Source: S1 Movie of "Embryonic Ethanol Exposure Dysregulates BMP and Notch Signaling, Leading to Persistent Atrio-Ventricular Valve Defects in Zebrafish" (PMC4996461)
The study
The authors expose zebrafish embryos to ethanol (100 or 150 mM) from 3 to 24 hours post fertilization, return them to normal medium, and later examine the heart, especially the atrio-ventricular canal between atrium and ventricle, where the valve forms.

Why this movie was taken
It is the untreated control for two companion movies of ethanol-treated embryos. It shows the beating heart of a living 3-day-old Tg(fli1:EGFP) embryo kept in plain embryo medium and embedded in low-melting agarose. EGFP labels endothelium and endocardium (the inner lining of the heart), shown here in grey. Single panel, selective plane illumination microscopy (SPIM). Taken at 100 frames per second and shown at 16, so about six times slower than real time; the file contains many repeated frames, so file frame number is not a reliable clock. The ventricle faces upward. No printed labels, clock or scale bar.

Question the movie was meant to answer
How do the heart chambers and the canal between them look and move during the heartbeat in an untreated embryo?

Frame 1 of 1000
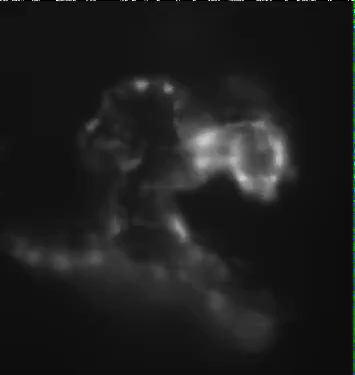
The heart of a 3-day zebrafish is a two-chambered pump in series: venous blood enters the atrium, crosses the atrio-ventricular (AV) canal, and is ejected by the ventricle. Fli1:EGFP marks only the endocardium and vessel endothelium, so myocardial contraction is read indirectly, from how it moves this lining. In other zebrafish work, AV endocardial cells at this age are cuboidal and are beginning to build valve leaflets, while endocardium in the chambers stays thin. This untreated embryo sets the reference for chamber shape, canal closure and coordination against which early ethanol exposure, spanning gastrulation and the start of heart formation, can be judged.

The atrium is most likely the large, thin-walled sac, its lining a faint outline with scattered brighter cells; it narrows toward the venous inflow at the yolk, where endothelium is also labelled. The ventricle is the smaller, strongly labelled chamber, with endocardium ringing a narrow lumen. Between them, two bright endocardial masses face each other across the AV canal, consistent with developing valve cushions lying close together.

The wide atrium and compact ventricle suggest ventricular contraction with the atrium filling, but one frame cannot establish phase or whether the canal is sealed.

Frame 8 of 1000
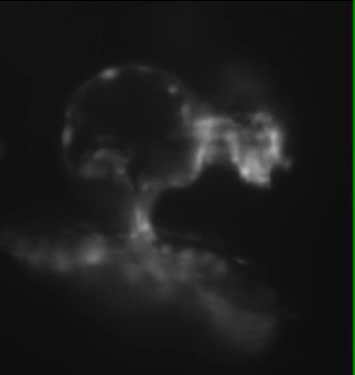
The ventricle is finishing its ejection while the atrium completes filling, which supports the phase suggested earlier. The ventricular lining draws inward and its dark lumen largely disappears as the myocardium outside it squeezes. Meanwhile the atrium swells from an irregular sac into a taut, rounded one, its thin endocardium and scattered brighter cells carried outward.

The venous inflow changes most: its labelled walls stay far apart for most of the interval, then come together abruptly at the end to form a narrow neck, within about a tenth of a beat. This is probably the contraction wave beginning at the venous inflow; other zebrafish work sees each beat start there, where the pacemaker cells lie [PMC3473062]. It would push a last volume into the atrium and limit backflow into the veins once the atrium contracts; passive stretching of the inflow or motion through the light sheet could add to the narrowing.

At the AV canal, the two endocardial masses blend into a more continuous band facing the full atrium, consistent with a closed valve, although leaflet contact is not resolved.

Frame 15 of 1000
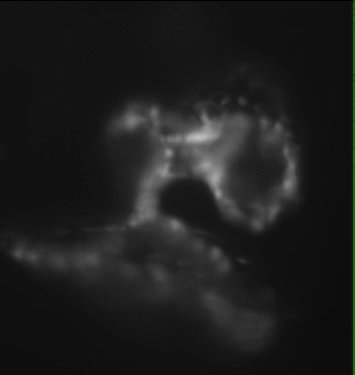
The atrium contracts and fills the ventricle, reversing the previous phase. The far atrial wall folds inward first, and the last open part of the lumen lies beside the AV canal. This order fits a contraction wave travelling from the inflow toward the canal, although motion through the light sheet could distort the sequence. As the atrial lining shrinks, its scattered endocardial cells crowd together and look brighter, which needs no change in EGFP expression.

The ventricular lumen reopens early and grows steadily as its lining spreads into a knobbly ring. The relaxed ventricle is therefore probably receiving atrial blood before its own delayed contraction, though blood itself is unlabelled.

At the AV canal, the continuous band separates into two endocardial masses with a dimmer passage between them, consistent with opening. The inflow stays a narrow column, which would limit backflow, while a dark space appears upstream at the yolk, perhaps venous blood collecting for the next beat.

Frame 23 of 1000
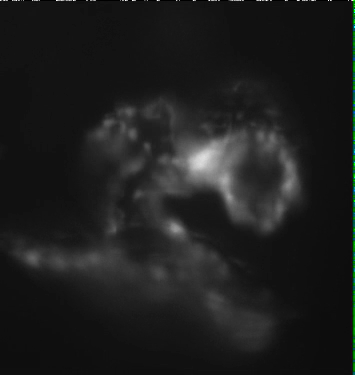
The heart passes from atrial emptying to ventricular contraction, and the AV canal closes before the ventricle visibly shrinks. The two endocardial masses come together early into one compact, brighter plug, obliterating the dim passage between them; crowded cells explain the brightness without new EGFP. AV canal myocardium probably squeezes the cushions together as the slow impulse crosses toward the ventricle, though falling atrial pressure could also help. Contact between individual leaflets is still unresolved.

The atrium then relaxes. Its crowded endocardial cells spread apart, and the inflow column tilts, widens and breaks into separate walls with dark gaps running up from the yolk. This fits venous blood entering, perhaps from the dark space noted upstream, but blood is unlabelled.

The ventricular lumen narrows only modestly by the end, its knobbly lining still a ring, so most of the ejection probably lies ahead. A closed canal at this point would direct that blood toward the outflow rather than back into the refilling atrium.

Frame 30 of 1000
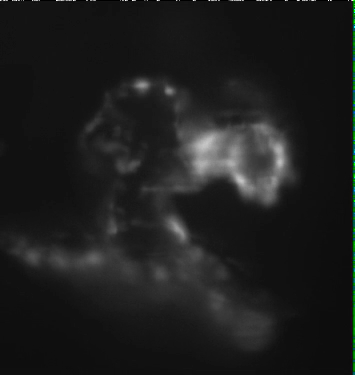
The ventricle is now ejecting in earnest while the atrium refills, so the two chambers change volume in opposite directions. The ventricular lumen shrinks steadily from all sides and its free end is drawn toward the AV canal; the lining thickens and brightens as the contracting myocardium packs the same endocardial cells into less area.

The atrial endocardium spreads outward around a growing dark lumen, and its crowded cells separate into isolated bright spots along the roof. The inflow walls stay apart with a dark space between them, as expected if venous blood is entering. Venous pressure probably drives this filling, perhaps helped by suction as the ventricle shrinks within the pericardium.

The compact AV plug broadens into a band with brighter upper and lower parts. No clear dark channel opens through it, so it probably still resists backflow. Rising ventricular pressure may be spreading the cushions, or the canal myocardium may be easing its squeeze; a slight leak cannot be excluded without labelled blood.

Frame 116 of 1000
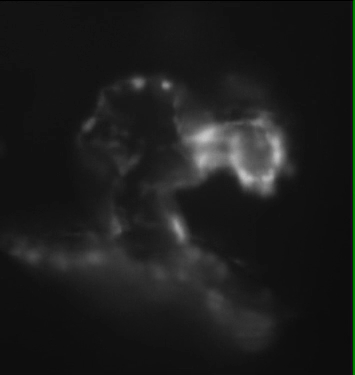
The heart repeats the same beat three times without a lasting change in chamber form, so this control embryo keeps a regular rhythm with one atrial contraction for each ventricular one. The same endocardial cells on the atrial roof return to nearly the same positions. The current frame differs from the last mainly by being slightly later in ejection, with a smaller ventricular lumen and a rounder atrium.

Each new cycle supports conduction from the inflow through the atrium and, after a delay, to the ventricle. The inflow draws into a column while the atrium is still open; the atrium then collapses as the ventricle expands, and the AV endocardium forms its compact plug before strong ejection.

During ejection, that plug again becomes two masses with a dimmer strip between them. They stand only about half as far apart as during atrial contraction, and the strip between them is brighter, so this need not be the same opening. The strip could be cushion tissue between endocardial layers, cells outside the light sheet or a narrow leak; without labelled blood, competence remains unproven.

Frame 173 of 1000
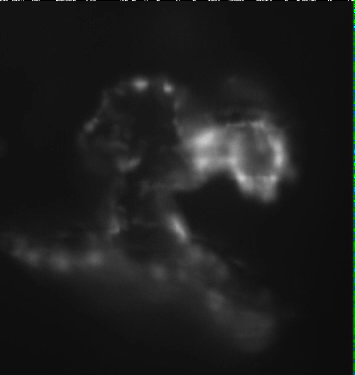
The heart's state has not changed: the ventricle is again in mid-ejection while the atrium refills, with the same endocardial cells on the atrial roof and the same chamber proportions. The slightly larger ventricular lumen only places this frame a little earlier in ejection than the last. Inflow narrowing, atrial emptying, canal closure and ventricular ejection keep their order over two more beats at nearly the same spacing, so conduction looks stable.

These cycles sharpen the reading of the AV canal. While the atrium contracts, the two endocardial masses move well apart and the gap between them joins the atrial lumen, which better supports true opening. They then merge into the plug, which lasts through about the first half of ventricular shrinkage. The later strip is much narrower and is crossed by labelled lining on its ventricular side, so it is more likely cushion tissue or folded endocardium than an open channel. A small leak remains possible.

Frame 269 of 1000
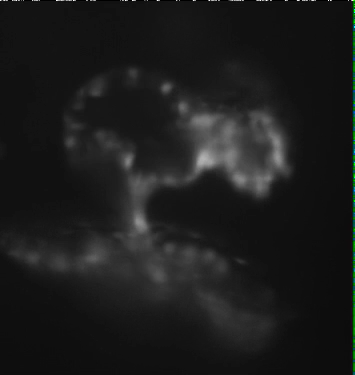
The heart keeps the same form and order of beating, with the same atrial endocardial cells and chamber proportions. The current frame simply catches a later phase, the handover from ventricular ejection to atrial contraction. The inflow walls have drawn into a column and the far atrial wall is beginning to fold, while the ventricular lining, most crowded just before this, is spreading and dimming as its lumen reopens.

The AV endocardial masses are farther apart than during ejection, and the atrial lumen bulges toward them. Diffuse signal still bridges the gap, so the canal is probably just starting to open.

This timing refines how the ventricle fills. The lumen reopens a little while the atrium is still large, probably by relaxation, but most expansion accompanies atrial collapse. Other zebrafish work likewise separates an early wave drawn in by the ventricle from a later one driven by atrial contraction [PMC2773122]; here the second dominates the visible motion. With little overlap between contraction of the two chambers, the atrium would empty into a relaxing ventricle; blood flow itself remains unseen.

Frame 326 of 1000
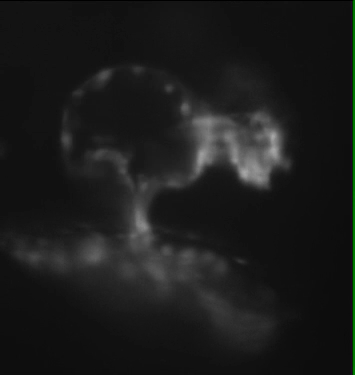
The heart is unchanged in form and beat order, and this frame catches it at the end of ventricular ejection, just before the atrial collapse that had begun in the last one. The ventricular endocardium is crowded around an almost obliterated lumen, while the atrium is full, its lining smooth and its cells widely spaced.

This cycle clarifies the last step of atrial filling. The inflow walls stay apart through most of ejection, then draw quickly into a column as the wrinkled atrial lining becomes taut. The ventricle hardly shrinks over that step, so suction from ejection probably contributes little to it. An actively contracting inflow, topping up the atrium, fits better. The atrial endocardium beside the inflow curves inward as a lip, which might help limit backflow, though it could simply be a fold.

At the AV canal, the dim strip seen earlier in ejection becomes less distinct, and labelled lining spans the atrial face. That favours deforming cushions over an open channel, without excluding a leak.

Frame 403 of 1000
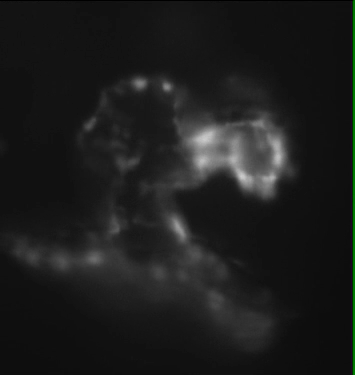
The heart keeps the same chamber form and beat order. This frame returns to mid-ejection, with the ventricular endocardium drawn in around a smaller lumen, the atrial roof cells spreading again and the inflow walls wide apart.

These cycles show how the two ends of the atrium alternate. As the atrium collapses, its inflow stays a narrow column while the AV endocardial masses stand apart. The masses then merge into a plug near peak ventricular expansion, when the inflow is still mostly narrow and its column lies drawn toward the canal. Just afterwards the inflow walls separate, from the yolk end upward, and the atrium refills. A conducted wave with a delay at the canal probably sets this order. With no mature leaflets to rely on, the muscular inflow and AV canal could act like sphincters, favouring forward flow.

The plug stays single while the ventricle shrinks fastest and splits into two masses about halfway through, before the shrinkage slows. The split therefore does not follow a late surge in ejection; the canal myocardium easing its squeeze is one possible cause. Blood is unlabelled, so a leak remains untested.

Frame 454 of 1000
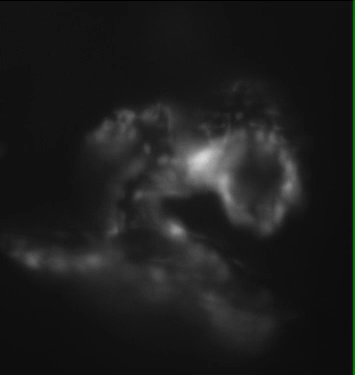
The heart keeps the same form and beat order. This frame falls earlier than the last, at the start of atrial refilling, when the ventricle is still near its fullest and the AV endocardium is a single compact plug.

The atrium begins to reopen before the ventricle has shrunk much: its crowded roof cells loosen and the inflow column splits into walls with dark gaps between them. Atrial relaxation, elastic recoil and venous pressure therefore probably start refilling. Suction from ventricular ejection, suggested earlier, is more likely to help later, when the ventricle shrinks quickly.

The expanded ventricular lining resolves into spots separated by dark gaps, which merge into a brighter rim during ejection. The gaps could be unlabelled myocardium between endocardial pockets, as in the early trabeculae that other work describes near this age, or simply stretched spaces between cells. The AV canal is not a fixed anchor: in each ejection it travels away from the yolk inflow about three fifths as far as the free ventricular wall. The chamber therefore shortens toward a moving junction, and that displacement probably helps lengthen the refilling atrium.

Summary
The heart of this 3-day embryo works as two pumps in series, read through its Fli1:EGFP endocardium because myocardium and blood are unlabelled. Sixteen rapid ventricular expansions appear between frames 1 and 454, and 35 in the whole file, 28.7 ± 0.3 file frames apart (mean ± SD). The rhythm is therefore steady to about 1%; because file frames are not a reliable clock, a true heart rate cannot be given.

In each beat, the inflow draws abruptly into a column around the full atrium (frames 8 and 326). The atrium then collapses, AV endocardial masses part and the ventricle expands (frame 15). The masses merge into a plug near peak ventricular volume, and the atrium begins to reopen before the ventricle has shrunk much (frames 23 and 454). Ejection then proceeds as the atrium refills (frames 30 and 116). A wave conducted from the inflow, delayed at the canal, probably sets this order; other zebrafish work shows the impulse crossing the canal slowly [PMC4161048]. Filling appears mainly atrial, with some early ventricular relaxation. Chamber form and order showed no lasting change, with near-identical states recurring in frames 23 and 454.

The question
The movie answers the question clearly for chamber motion but only partly for the canal. The chambers alternate: the atrium is a thin-walled sac, round and taut when full (frame 326) and crumpled when empty (frame 15), whereas the ventricle changes from a knobbly ring (frames 23 and 454) to a crowded, nearly lumenless lining (frame 326). The canal moves too, travelling away from the inflow during ejection by about three fifths of the free ventricular wall's excursion. Its facing masses separate widely during atrial contraction (frame 15) and form a plug before strong ejection (frames 23 and 454). In mid-ejection they look double again (frames 1 and 116), about half as far apart, so separation alone does not prove opening. Leaflets, sealing and backflow are unresolved; other work still finds some flow reversal in normal 3-day hearts [PMC8284633]. One embryo cannot show the effect of ethanol.

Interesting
1. The ventricle expands faster than it shrinks. Most of the growth of its outline takes about 4.5 file frames, most of the shrinkage 10 to 13. Strong atrial drive into a compliant chamber could explain this, and other work reports rapid diastolic but steady systolic flow at this age [PMC8284633]. I am confident of the asymmetry in this plane, less of volume. Volumetric imaging with labelled blood and myocardium could test it.

2. The AV plug forms before strong ejection, stays single through the fastest shrinkage, then splits into two masses (frames 23, 30, 116). Canal myocardium could close it first and then ease, or ventricular pressure could deform the cushions; out-of-plane motion is an alternative. The sequence is clear, the mechanism uncertain. Labelled canal myocardium, calcium imaging and red-cell tracking could separate these.

3. The inflow narrows just before atrial collapse, within about a tenth of a beat, and stays narrow during most of it, with an endocardial lip beside it (frame 326). It could top up the atrium and limit backflow, moderately likely; the lip's role is speculative. Inflow calcium imaging, red-cell tracking and local ablation of inflow muscle could test this.

